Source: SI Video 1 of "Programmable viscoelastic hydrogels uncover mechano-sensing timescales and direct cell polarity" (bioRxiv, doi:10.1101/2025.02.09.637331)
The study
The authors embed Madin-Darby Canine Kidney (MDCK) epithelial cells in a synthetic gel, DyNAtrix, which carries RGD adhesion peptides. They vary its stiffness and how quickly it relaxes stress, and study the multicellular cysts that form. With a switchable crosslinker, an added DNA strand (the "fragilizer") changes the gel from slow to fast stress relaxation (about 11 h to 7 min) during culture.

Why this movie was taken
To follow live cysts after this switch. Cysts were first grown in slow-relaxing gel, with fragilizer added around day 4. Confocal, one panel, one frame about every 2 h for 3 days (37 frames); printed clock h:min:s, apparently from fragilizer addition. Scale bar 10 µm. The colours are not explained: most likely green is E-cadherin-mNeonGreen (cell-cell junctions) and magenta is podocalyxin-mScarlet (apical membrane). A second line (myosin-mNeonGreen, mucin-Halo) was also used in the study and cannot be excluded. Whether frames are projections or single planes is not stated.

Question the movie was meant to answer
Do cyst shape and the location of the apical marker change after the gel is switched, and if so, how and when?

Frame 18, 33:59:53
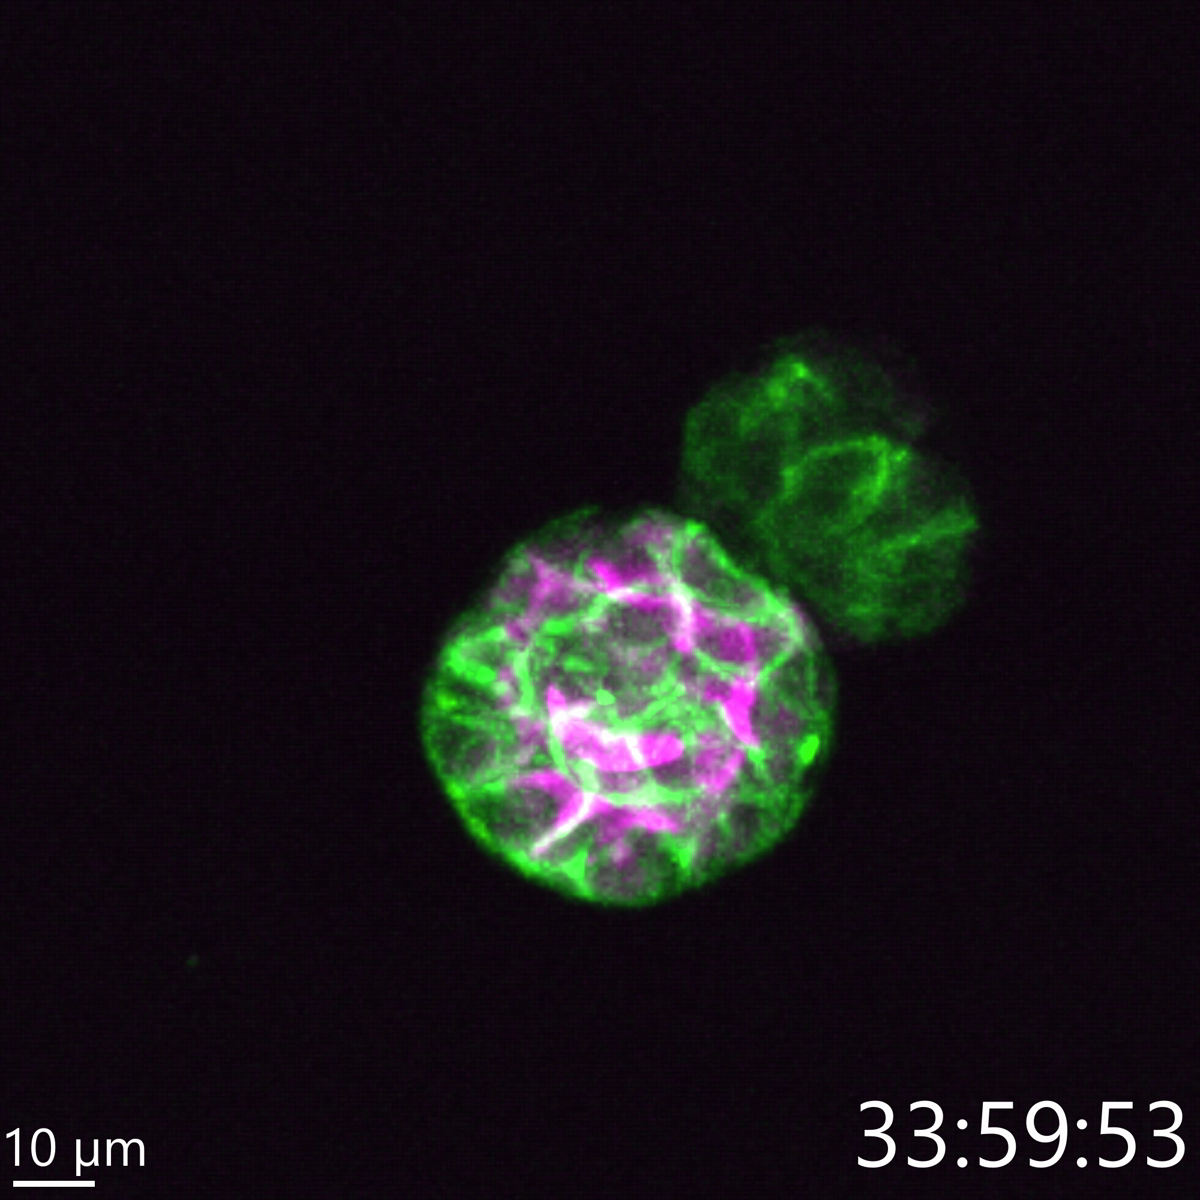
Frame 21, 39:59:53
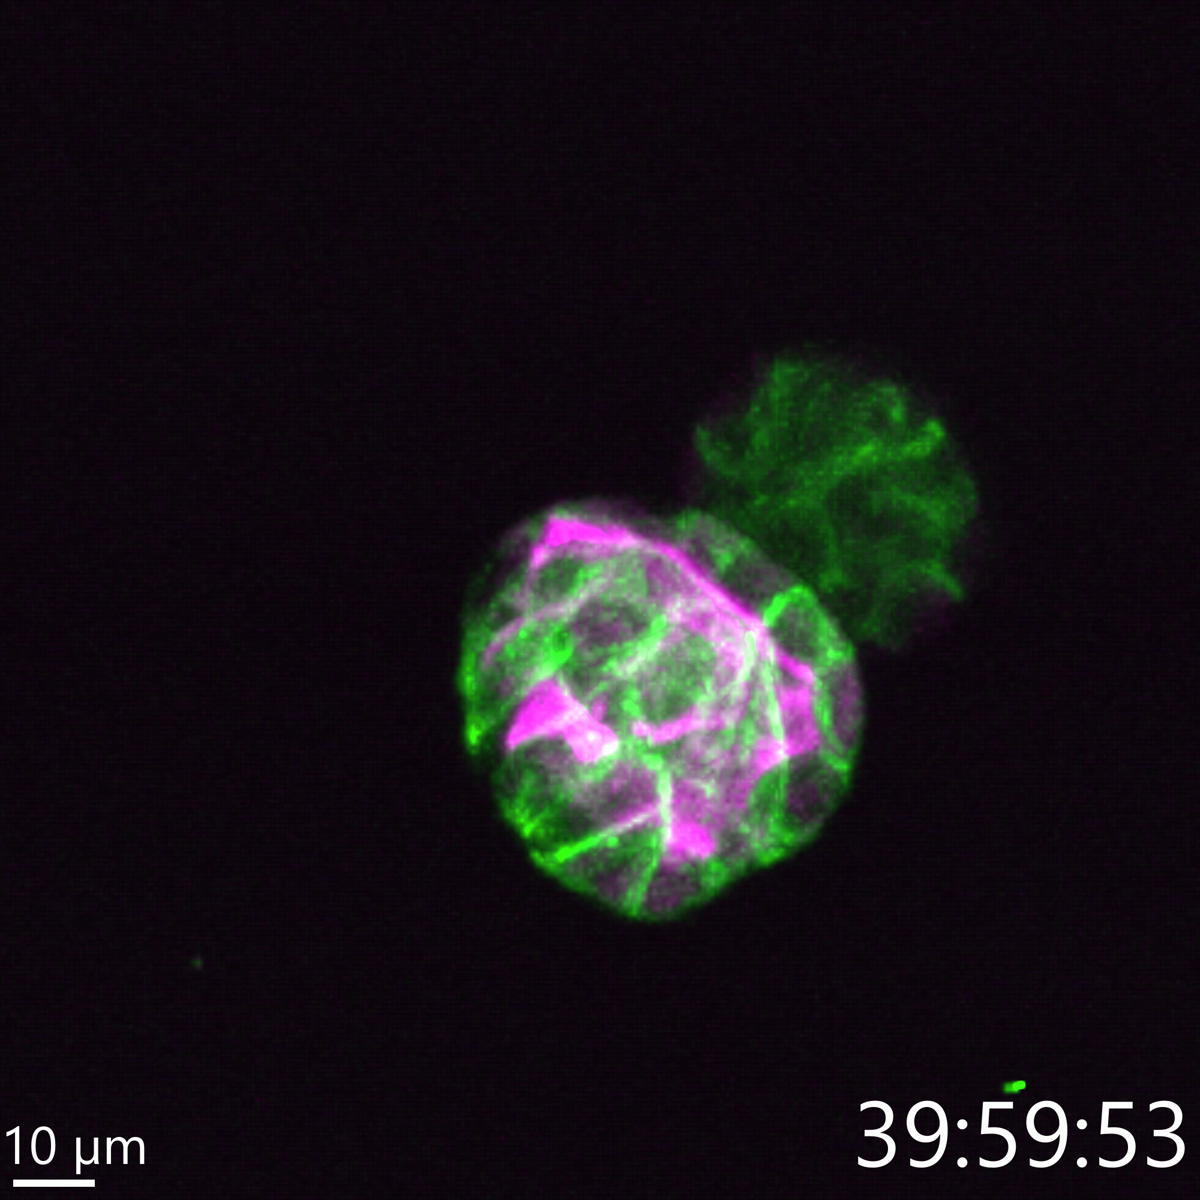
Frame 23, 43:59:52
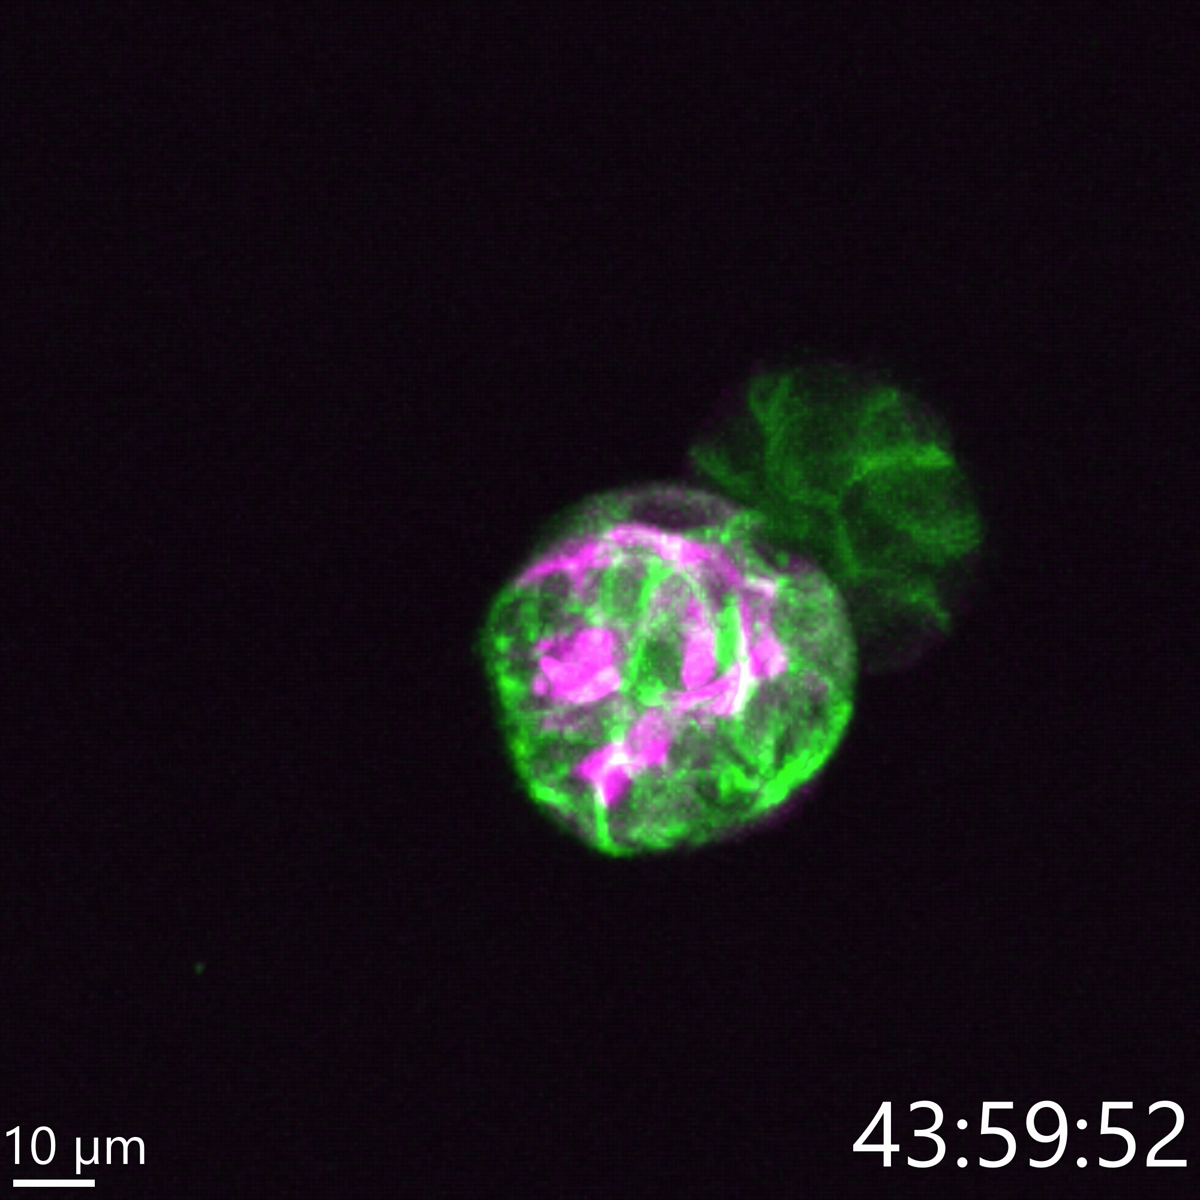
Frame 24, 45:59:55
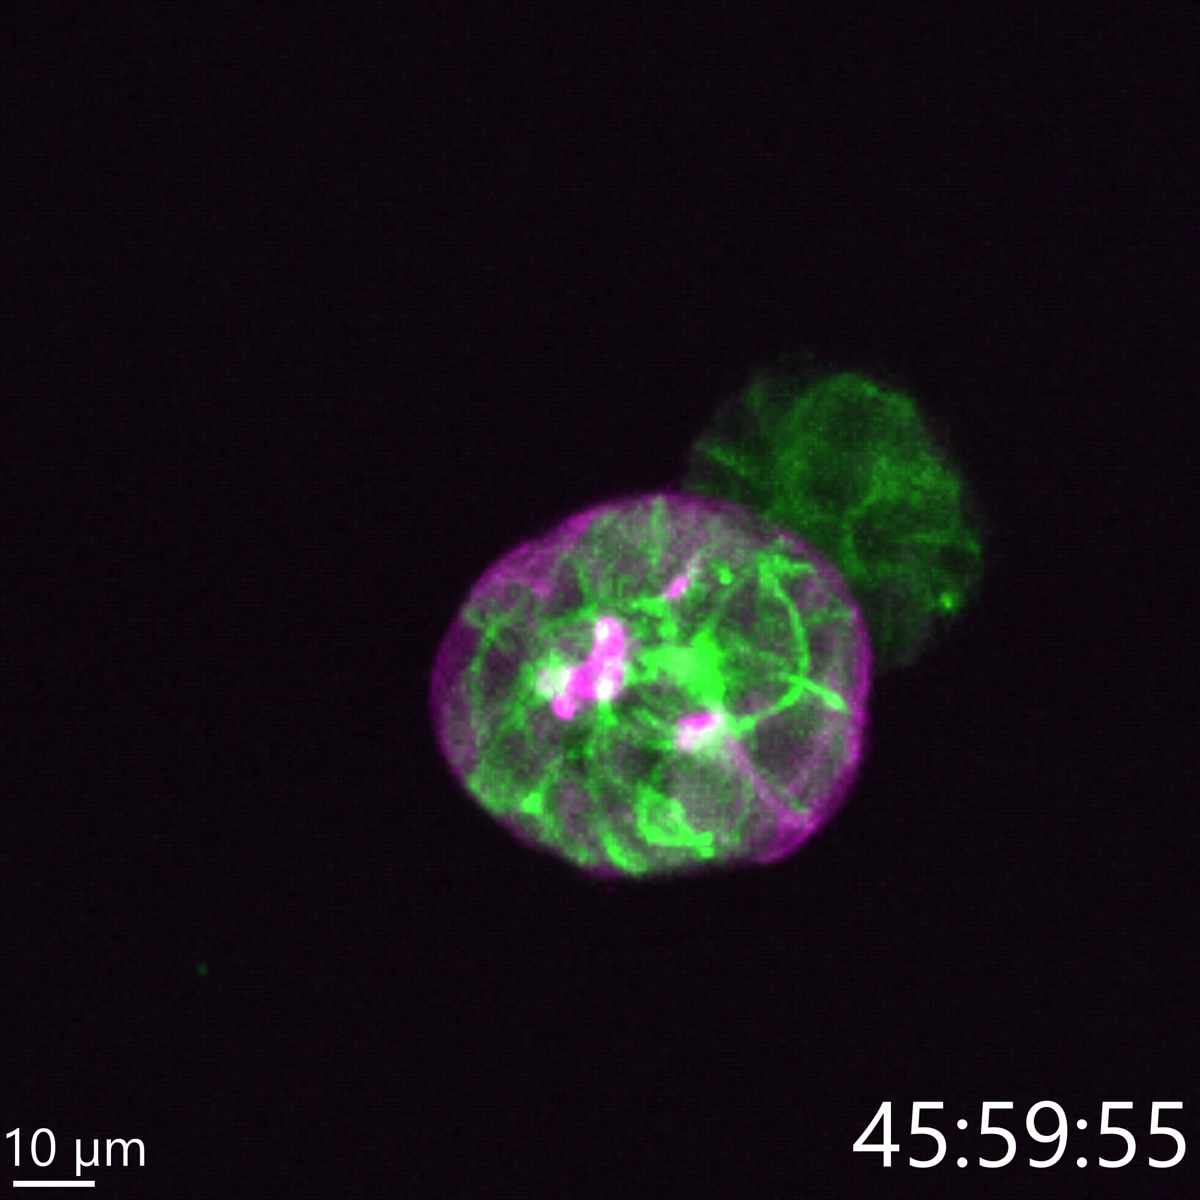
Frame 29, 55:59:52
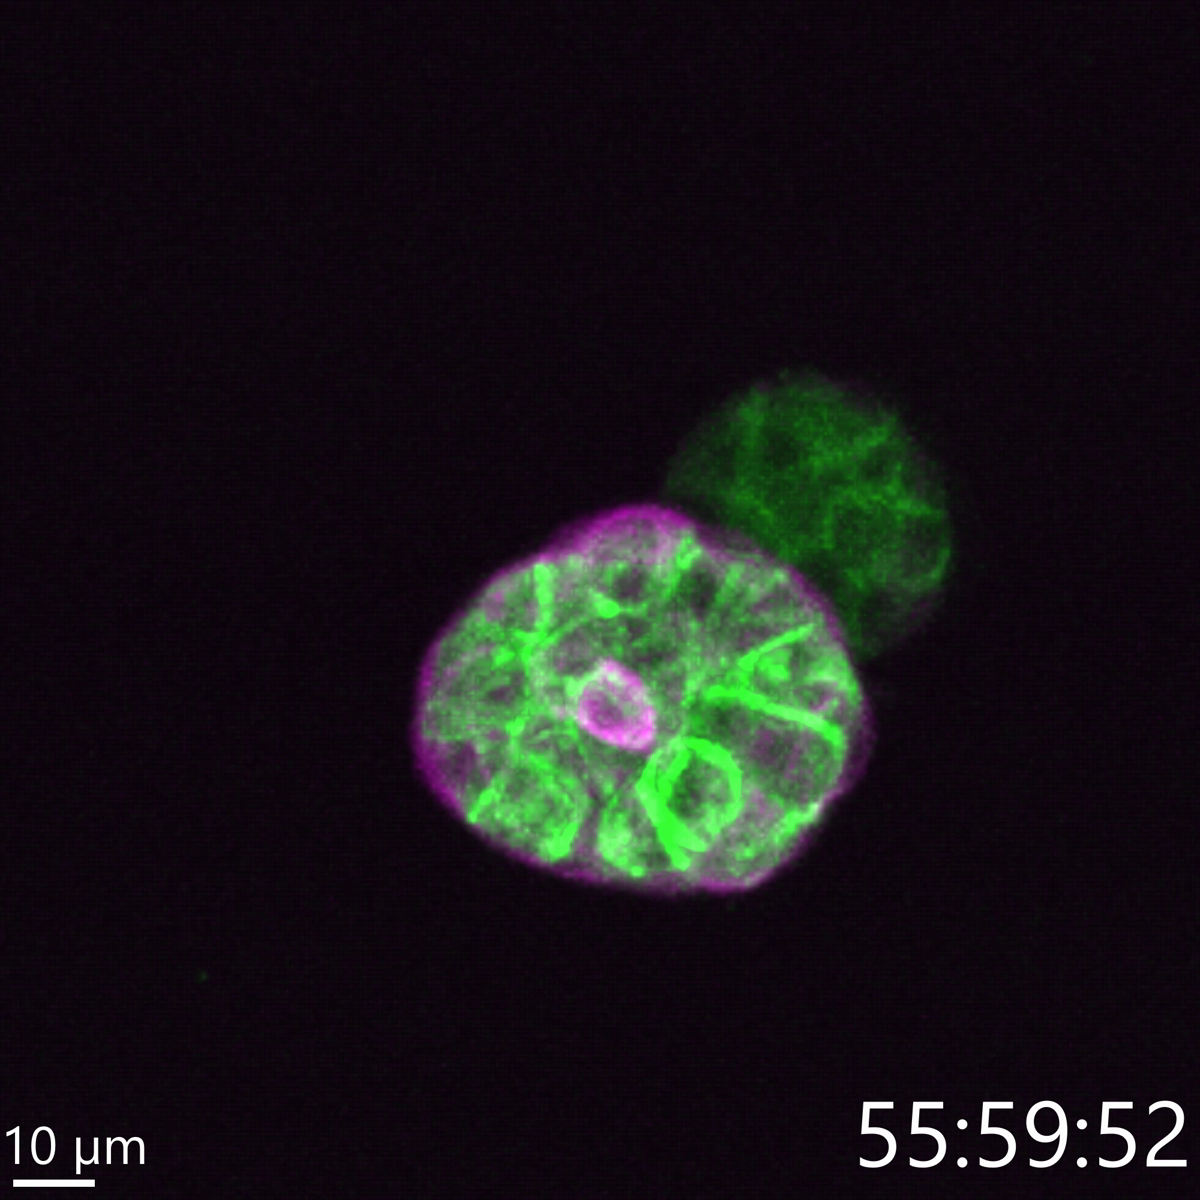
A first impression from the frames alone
Near cyst-wide polarity flip in one 2 h interval, about 44 h after the gel switch. Seen: podocalyxin stays inside with a mainly junction-marked rim to 44 h. By 46 h it lines most of the free surface while the inner pockets shrink, and the junction marker moves off much of the rim. Inference: cells far apart around the cyst change together, so a threshold or a shared mechanical event fits better than independent cell-by-cell repolarisation. The gel is stated to relax in about 7 min, so the delay must lie in the cells, their secreted matrix, or slower gel evolution. The abruptness is also reported by the authors, so the open points are the trigger and the synchrony.

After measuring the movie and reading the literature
Cyst inner marker jumps outside within hours
In 2 of 2 filmed kidney-cell cysts the inner-surface marker moved to most of the outside within one or two 2 h frames, just after the marker signal dipped, which may mean that the cyst opened and turned inside out, though no turning sheet was seen.

An apical-in cyst keeps podocalyxin on its lumens and E-cadherin out to the gel-facing edge. In 2 of 2 marker-bright cysts this arrangement reversed within one or two frames. In the main movie, between 44 and 46 h, podocalyxin-dominant rim sectors rose from 2 to 17 of 24 and bright inner pixels fell by 70%. In SI Video 2, between 26 and 28 h, sectors rose from 1 to 22 of 24. Neighbour brightness and size and the background did not change, so this is not a focus or display effect.

The authors report the flip: no progressive basal podocalyxin, then a switch in less than 2 hours, with Video 2 shown in Fig. 4g. Figures S12 and S13 hold only still images and size or roundness.

The tests that would establish mechanism cannot be run here: there are no z-stacks, nuclei, short intervals or unswitched movies. What can be measured is the run-up. The largest fall in podocalyxin signal came one interval before the flip in both cysts, 22% and 17%. The outline contracted by 18% in the main cyst, but by only 5% in Video 2, which shows a larger dip later, so contraction counts for 1 of 2. A first podocalyxin crescent overhung the E-cadherin edge by 8-9 px in main frame 23, where the largest earlier overhang was 1 px; Video 2 showed none, so a local start also counts for 1 of 2. Frames 24-25 show a podocalyxin-lined band from an inner pocket to that same edge, but after most of the coat was present.

I infer eversion at 55%: a local opening, collapse, then turning of the sheet, which would give synchrony without every cell crossing a threshold together. Rapid trafficking in each cell keeps 33%, helped by the absence of a local start in Video 2. The first reader's shared mechanical event is thus favoured, not shown.

The delay argument needs correcting. Seven minutes is the relaxation time of switched gel; strand entry takes time and the protocol allows 16 h. Two cysts differing by 18 h suit a chance break but do not exclude uneven conversion.

Eversion itself is known: the nearest paper opened shows MDCK spheroids everting after Rho activation or ablation, dependent on alpha6beta4 and laminin; enteroids evert when matrix is removed. What is left as new is a possible gel-relaxation trigger. Stacks every 5 min with labelled nuclei, mock strand and alpha6 block would decide: eversion predicts one opening and moving nuclei, trafficking predicts a closed wall and stationary nuclei.

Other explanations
1. Near-synchronous repolarisation by trafficking in each cell, about 33%. For: known in MDCK as cited by others; whole rim within one frame with no local start in Video 2; inner and outer pools could exchange in 2 h. Against: does not predict the contraction (1 of 2) or signal drop (2 of 2); no gradual rim build-up before.
2. Apical membrane from a ruptured lumen spreading over the outside, or one lobe overgrowing, without the sheet turning, about 10%. For: multi-lumen cyst, retained pocket. Against: E-cadherin leaves most of the rim at once.
3. Focus, drift or display artefact as the whole explanation, about 2%. Against: stable neighbour and background, change persists 26 h, repeats. The exact size of the frame 23 dip could still include a focus or rotation effect.
4. Imaging damage as a trigger: untested, no un-imaged cyst is followed. Still-image populations fall from about 45% to 15% apical-in after switching (Fig. 4d), so imaging is not needed for inversion in general.

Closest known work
Nearest: PMC13405224 (passages opened; J Cell Sci 2026). MDCK spheroids: local break in cell-cell adhesions, rapid lumen collapse, then collective migration everts the spheroid; laser ablation everted 4 of 5 wild-type cysts; alpha6beta4 and laminin needed. It credits eversion inside matrix to Narayanan 2023, not found in PMC search and not opened. Same: cell type, apical-in to apical-out as a unit. Different: Rho activator or ablation, not faster gel relaxation; and it found no Rho-driven eversion in collagen without a laminin network, so whether cysts in synthetic RGD gel have laminin matters and is unmeasured.
PMC6391775 (passages opened; Co 2019): enteroids evert as a unit, expelling lumen contents, after matrix removal. 
PMC10716043 (passages opened): earlier DyNAtrix paper; MDCK polarity depends on RGD and relaxation time; no live inversion in those passages.
PMC8016639 (passages opened): MDCK podocalyxin time-lapse at 3-4 h with soluble matrix; no eversion in those passages.
Left as new: only a possible eversion after a gel relaxation switch, with a marker-signal drop before it in 2 of 2 cysts.

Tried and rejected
Focus or drift for the flip: rejected. Red-only mask area jump of +33%: partly a mask effect, replaced by the two-channel outline, +22%. Frames 20-21 rim patches as precursors: different angle, near an inner pocket, no overhang at angles tested. Local start in Video 2: not found. Outline dip as a repeated precursor: withdrawn, Video 2 has a larger dip later. Fixed gel clock: disfavoured by the 18 h difference, not excluded.

